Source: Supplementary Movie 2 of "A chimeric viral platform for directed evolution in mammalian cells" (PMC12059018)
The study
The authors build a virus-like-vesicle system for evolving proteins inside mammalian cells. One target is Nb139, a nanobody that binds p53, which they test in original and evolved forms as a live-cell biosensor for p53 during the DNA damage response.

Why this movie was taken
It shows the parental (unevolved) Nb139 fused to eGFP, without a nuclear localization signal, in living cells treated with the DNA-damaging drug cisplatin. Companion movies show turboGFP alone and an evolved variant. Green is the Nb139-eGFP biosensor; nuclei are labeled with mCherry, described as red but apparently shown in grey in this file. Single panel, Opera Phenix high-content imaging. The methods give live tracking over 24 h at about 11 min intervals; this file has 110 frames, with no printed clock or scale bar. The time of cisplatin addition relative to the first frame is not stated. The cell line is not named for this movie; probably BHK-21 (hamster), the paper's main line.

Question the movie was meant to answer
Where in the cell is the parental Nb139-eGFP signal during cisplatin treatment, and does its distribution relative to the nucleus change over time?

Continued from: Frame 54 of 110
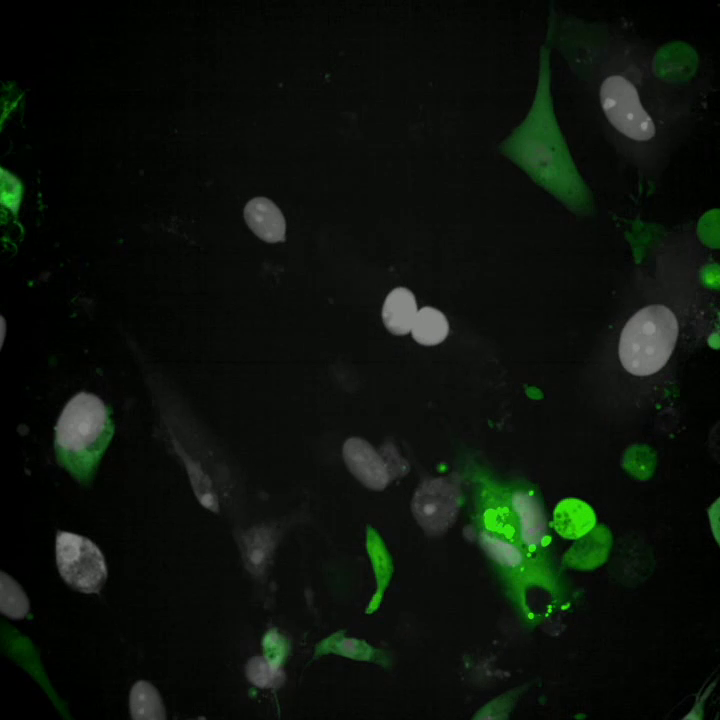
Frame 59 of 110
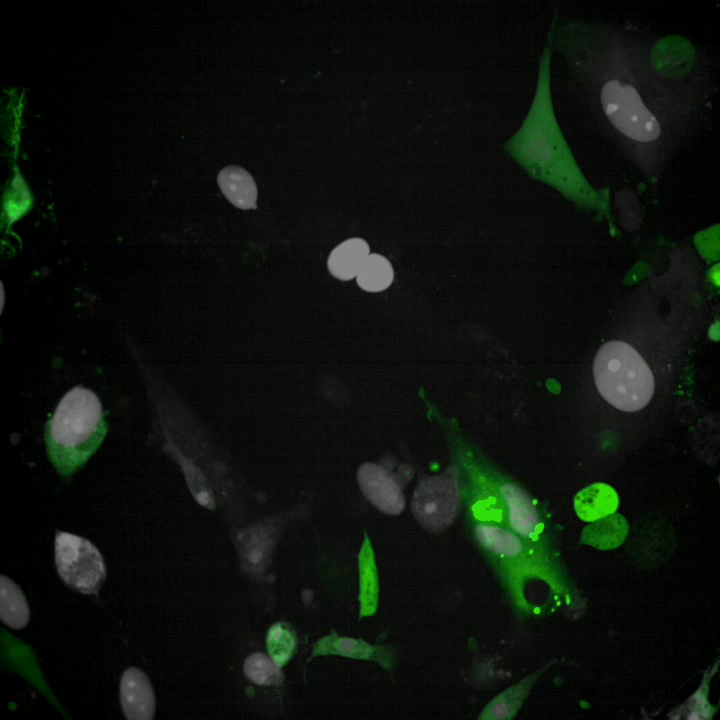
The large cell is polarizing again, rebuilding the upper process it had withdrawn. A faint filament appears, shortens, then lengthens over the next two frames to a ruffled, biosensor-positive tip before settling into a shorter taper; actin-driven protrusion with unstable adhesion would explain this. The cell body narrows, and the bright round cell and its oval neighbour move clear of its side. The clump beside the nuclei becomes more compact, fitting continued gathering of aggregates or lysosomes, while diffuse biosensor stays similar in nuclei and cytoplasm.

The triangular cell pushes a ruffled tip from its lower end, and small biosensor-free spots become clearer in its cytoplasm, probably vesicles or vacuoles. Its nucleus gains no obvious Nb139-eGFP over the cytoplasm, so p53-driven retention remains undetected.

The paired nuclei travel onward with a broader contact, fastest at first. The small bent cell straightens into a spindle, whereas the star-like body draws in to a compact oval, showing its spreading was temporary. The isolated round biosensor-positive cell fades abruptly, probably drifting out of focus after weak attachment.

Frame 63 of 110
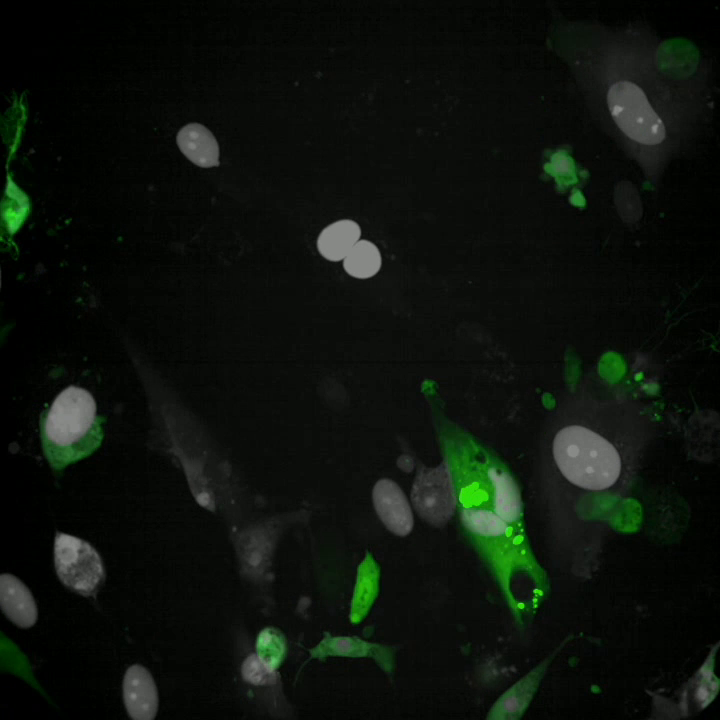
The triangular cell, until now among the most active survivors, collapses abruptly without first concentrating Nb139-eGFP in its nucleus. Its biosensor had roughly doubled over the previous six hours, evenly across the cell and without a matching mCherry rise. It stays spread while its lower edge ruffles, then loses its upper arm and shrinks into a knobbly strip, and one frame later is a small cluster of blebs. This fits apoptotic actomyosin contraction; cisplatin or expression toxicity could be the trigger. Motility did not predict stability.

The cell with the large oval nucleus probably releases its rear: its nucleus jumps toward the large cell, then slows, while biosensor-positive bodies behind it sweep inward and fine threads, probably retraction fibres, remain. As it arrives, the bright round cell becomes wedge-shaped, then dims and blurs. Being pushed out of focus is likely, though leakage from a dying cell is possible.

The large cell's tip broadens, withdraws and regrows to a knob, as clear vacuoles appear nearby. Diffuse biosensor in its nuclei has not risen, so p53-driven retention is still undetected.

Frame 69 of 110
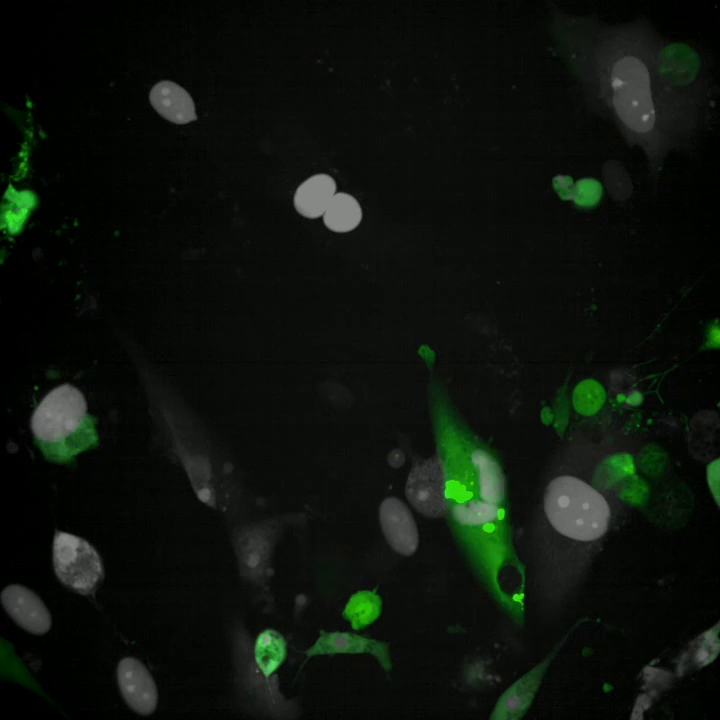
Cell loss continues, and neither collapsing nor surviving cells first gather Nb139-eGFP in their nuclei. The triangular cell's remnant swells its fine blebs into fewer, rounder lobes, then consolidates within about one frame into two smooth bodies. Bleb fusion or swelling after apoptosis could do this, but both markers stay inside, so its membrane still holds. At the field edge, the bright cell with the long upper process becomes lumpy as that process breaks into beads, probably another death. The small spindle cell shortens progressively into a compact, uneven body; it could be losing adhesion or entering apoptosis.

The large cell instead keeps polarizing. Its tip ruffles repeatedly and ends farther out, and brief curled ruffles form along its side, fitting actin-driven membrane folding. The clear vacuoles become hard to see, perhaps through emptying or fusion, though focus may contribute. Clumps persist beside nuclei whose diffuse biosensor stays flat, so p53-driven retention remains undetected.

The large oval nucleus now travels alongside this cell, while the paired nuclei migrate away still joined.

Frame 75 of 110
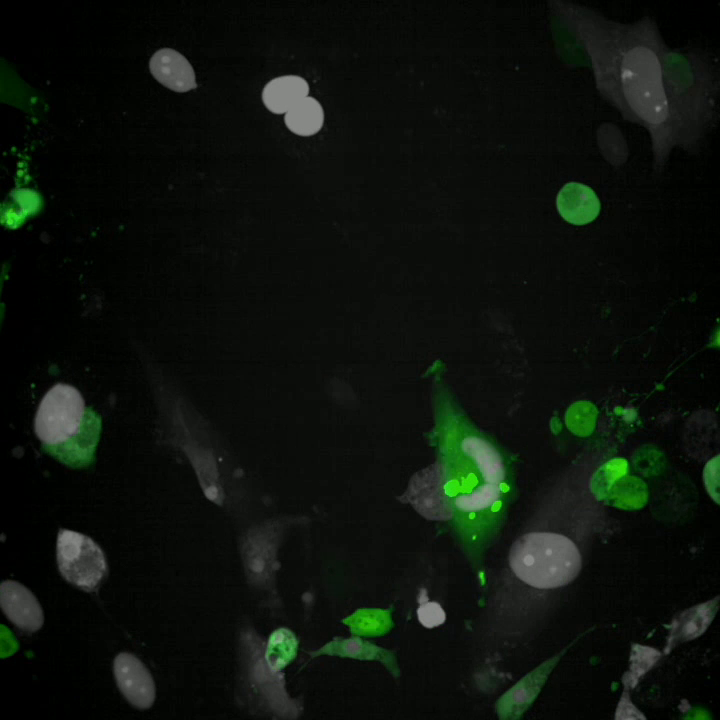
The large cell lets go of its rear and contracts toward its nuclei. The cytoplasm around the cavity thins to a narrow tail as the cavity disappears, probably by collapsing or opening at the edge. The tail then shortens, leaving biosensor-rich fragments, while small protrusions roughen the cell's sides and its upper tip repeatedly withdraws and regrows. The nuclei now look slightly richer in diffuse biosensor than the adjoining cytoplasm, but their own level has not risen; cytoplasmic thinning explains this better than p53-driven recruitment. The two nuclei curve around the central clumps, an arrangement that would fit an aggresome near the centrosome pressing on them.

The smooth oval mCherry nucleus beside this cell vanishes in the last frame, and a small, bright, compact nucleus with a fragment appears nearby. Abrupt apoptotic condensation is likely, though a drifting dead cell is possible. Without visible biosensor there, high Nb139-eGFP expression seems unnecessary for death.

The triangular cell's two remnants merge into one smooth round body that keeps both markers. Late apoptotic swelling fits, but an intact cell taking its blebs back would look similar. The compact former spindle cell regains pointed corners, weakening my suggestion that it was entering apoptosis.

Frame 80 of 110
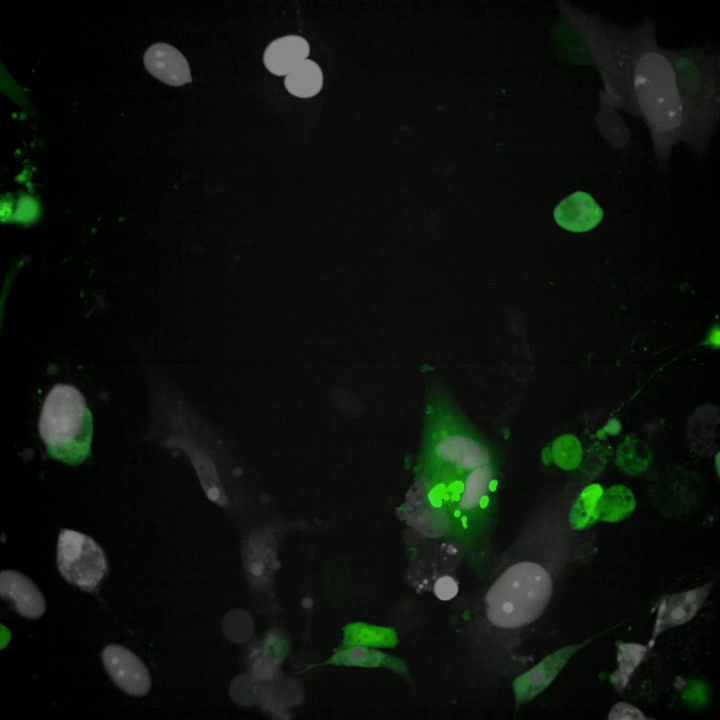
Two mCherry-positive cells are in different stages of dying. The condensed nucleus near the large cell fragments within about one frame, then sits as a smooth bright sphere among small fragments and faint blebs. Its staying in place favours my apoptosis reading over a drifting dead cell. Nearby, a faint, spread mCherry-filled cell sprouts small spheres that swell into balloons over the next frames, probably as water enters through a failing membrane (necrosis or late apoptosis). The biosensor-positive cell above it dims, through leakage or defocus.

The large cell's nuclei turn together around the perinuclear clumps, and the upper one becomes less curved, suggesting cytoskeletal forces rotate and bend them. A biosensor-rich piece moves from the fading tail toward the cell body; this one was probably still inside the cell, not left behind as I suggested. The upper tip is thinner. Diffuse biosensor dims in both compartments and remains only slightly higher over the nuclei, so p53-driven retention is still undetected.

The former spindle cell flattens into a block against its neighbour, further against early apoptosis. The paired nuclei migrate on, still joined.

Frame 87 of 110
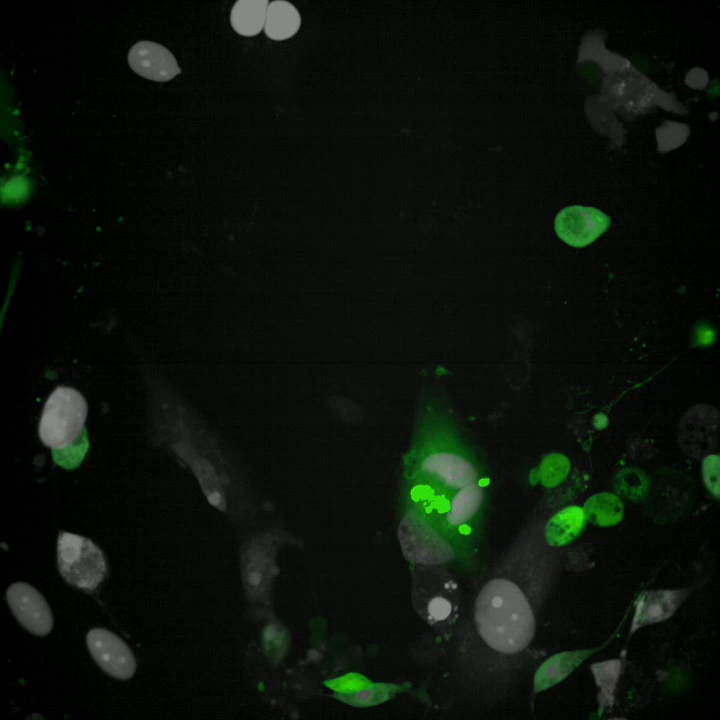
Another mCherry-positive cell dies here without any visible biosensor of its own. The faint, spread cell near the field edge stays intact, then within about one frame collapses into radiating lobes and loses its smooth nucleus. The lobes later separate into angular fragments around a speckled core. This fits apoptotic contraction and nuclear breakup, again unrelated to Nb139-eGFP expression. Below it, the rounded remnant of the triangular cell draws out to a blunt point while keeping both markers, so it is not simply an inert swollen corpse.

The balloons on the other dying cell vanish, probably by bursting or detaching. The biosensor-positive cell beside them becomes distinct and vacuolated, so its earlier dimming was probably defocus rather than leakage.

In the large cell, small clumps coalesce into one mass beside the curved nuclei while a few stay across from it, consistent with continued aggregate or lysosome gathering. Brief ruffles persist, and diffuse biosensor stays only modestly higher over the nuclei without rising there. A second teardrop-shaped cell, beyond the large oval nucleus, keeps a long process and gains no nuclear biosensor, so p53-driven retention remains undetected.

The large oval nucleus turns roughly a quarter circle, its nucleolus-like spots rotating with it, probably driven by cytoskeletal motors. The paired nuclei reach the field edge still joined.

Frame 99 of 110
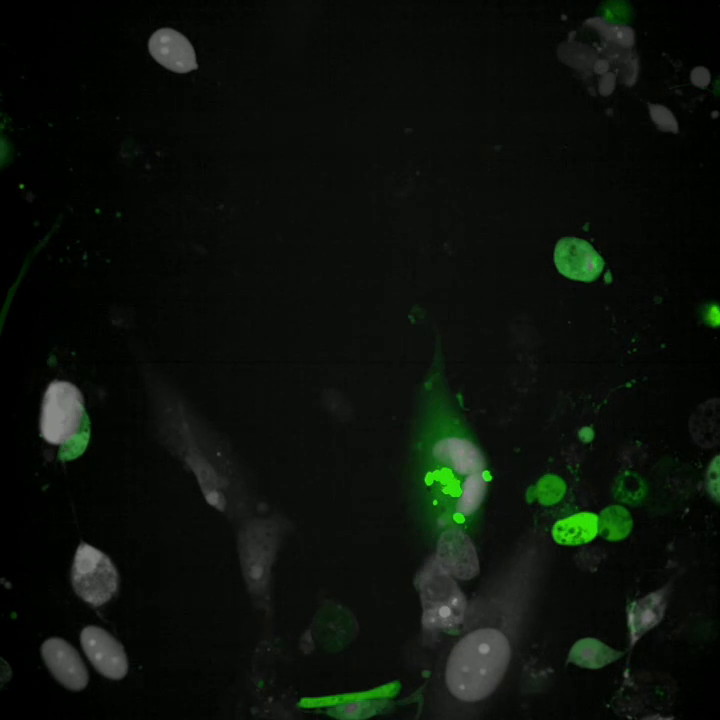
The condensed nucleus below the large cell passes into a later stage of death. It remains a bright sphere for several frames, then abruptly shrinks and dims as mCherry fills the lobed body around it. Rupture of the nuclear envelope would explain this redistribution, though a neighbouring body overlapping it could contribute. Elsewhere, a small oval biosensor-positive cell condenses to a bright bead, then fades, suggesting collapse followed by leakage or detachment. The radiating mCherry corpse gathers into rounded lobes, consistent with late swelling.

The triangular cell's remnant becomes angular, pushes out a ragged edge and sheds small pieces while keeping both markers. That activity weakens the case that its collapse was completed death; some cells recover even from late apoptosis (PMC6170572), but a slowly disintegrating corpse is also possible.

The large cell keeps polarizing: after repeated ruffling, its upper tip draws into a long, thin process. Its lower nucleus curves further around the coarse clumps, which persist without visibly clearing. Its nuclei now exceed the dimming cytoplasm in diffuse biosensor by about 1.3-fold, yet they too are dimmer than before. Cytoplasmic thinning therefore explains the contrast better than p53-driven recruitment.

The former spindle cell stretches steadily into a straight rod along its neighbour, probably through renewed adhesion and traction, which weighs further against apoptosis. The second teardrop-shaped cell shortens and rounds up, without clear nuclear enrichment.

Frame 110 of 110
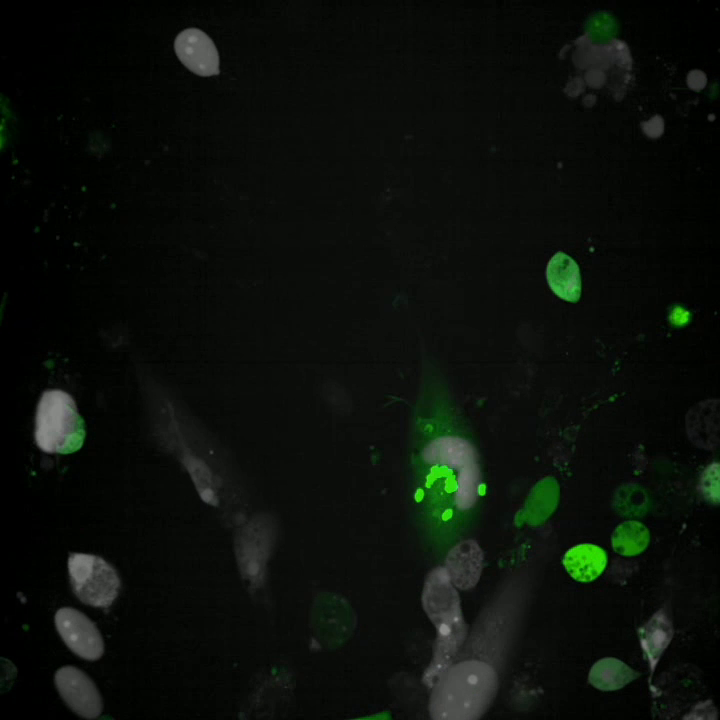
The parental biosensor ends the movie without moving decisively into nuclei. In the large cell, coarse cytoplasmic clumps remain and the diffuse Nb139-eGFP has dimmed overall. It stays modestly higher over the nuclei than in the thinned cytoplasm, but the nuclei have gained none. That fits weak intracellular binding or trapping in aggregates, but p53 itself is not measured, so low p53 remains possible. The two nuclei now close into a nearly continuous hook around the clumps, either pressed together or two lobes of one nucleus. The cell's upper process reaches a knobbed tip, then withdraws within a few frames as a fine branched filament appears on its side.

Nearby, the bright vacuolated cell stretches to a point against its round neighbour, detaches and rounds up, as if a residual adhesion snapped. A small double-labelled sphere loses biosensor before it disappears, suggesting leakage through a failing membrane. The two-lobed biosensor-positive body stays compact, then abruptly enlarges and dims, which fits swelling or flattening. The spindle-shaped mCherry body near the radiating corpse rounds and then indents, probably losing adhesion or entering death. The triangular cell's remnant is still compact and brightly labelled, so it has not lysed.

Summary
Times assume 11 min per frame; cisplatin timing is unknown. DNA damage is known to stabilize p53 and concentrate it in nuclei. A small nanobody fusion that binds p53 there could be retained, while an unbound one should diffuse through both compartments or remain where aggregation traps it. Nb139-eGFP filled both cytoplasm and nuclei from the start, unevenly between cells, and never clearly accumulated in nuclei.

Attached cells kept extending, migrating and retracting, probably by actin protrusion and adhesion turnover. Collapse was staggered and abrupt: one spreading cell blebbed by frame 17 (about 3 h), a round cell apparently burst at frame 37 (6.6 h), the triangular cell blebbed around frame 63 (11 h), and mCherry-positive cells without visible biosensor died around frames 75–87 (14–16 h). The triangular cell then became one smooth body that kept both markers and changed shape to the end, so its death is uncertain. Blebbing fits apoptosis, but cisplatin, viral vector and expression toxicity cannot be separated.

The large cell polarized, withdrew its rear around frame 75, and gathered biosensor into coarse perinuclear clumps between about frames 17 and 69 (3–12.5 h). They persisted to frame 110 (20 h), beside nuclei that had become a hooked profile.

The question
The parental signal lies in both cytoplasm and nucleus, with bright cytoplasmic clumps in some cells, and I saw no sustained shift into nuclei. The movie answers this partly. In the large cell, diffuse biosensor over the nuclei was about level with the brightest adjoining cytoplasm to frame 60 (0.9–1.1-fold), and about 1.3-fold higher after frame 90. Over that time, the nuclear level itself fell by roughly a fifth, so cytoplasmic thinning explains the rise better than recruitment. Nuclei in the turboGFP companion movie, which has no p53 binder, reached about 1.2-fold by the same measure. Frames 17 and 42 show the triangular cell with nearly even signal before it collapses.

The merged image shows whichever marker is stronger, so mCherry makes nuclei look biosensor-poor and can hide biosensor where it is brighter. Out-of-focus cytoplasm and few expressing cells limit the estimate further. Because p53 is unmeasured, absent recruitment could mean poor intracellular binding, trapping in aggregates, or little p53 accumulation.

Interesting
Biosensor clumps coarsen as the large cell's nuclei bend around them (frames 42–110). High expression makes some nanobody fusions misfold and aggregate (PMC6640688), so this could be an aggresome near the centrosome, or lysosomal storage. Gathering is clear; its cause is moderately uncertain. Vimentin, γ-tubulin, p62 and LAMP1 staining, plus nocodazole, would distinguish these.

The triangular cell's biosensor fades to about frame 25, then roughly doubles by frame 61 while mCherry barely changes. Renewed synthesis is simplest, but antigen binding stabilizes some intracellular nanobodies (PMC6640688), so rising p53 could contribute. A non-binding nanobody and p53 staining would test this.

Two touching mCherry nuclei travel and turn together for hours (frames 38–87), and the large cell also shows two nuclei until late. These could be binucleate cells from failed division after DNA damage, or cells fused by vector envelope protein, if it is made here. I am fairly confident of the coupling, not its origin. A membrane dye, and mixing cells carrying different nuclear labels, would test this.

Cells collapse with or without visible biosensor, and motile cells can do so within about one frame. High expression therefore seems unnecessary for death, though the sample is small. Untreated and vector-free controls, with caspase-3/7 and permeability dyes, would separate causes, death modes and recovery.

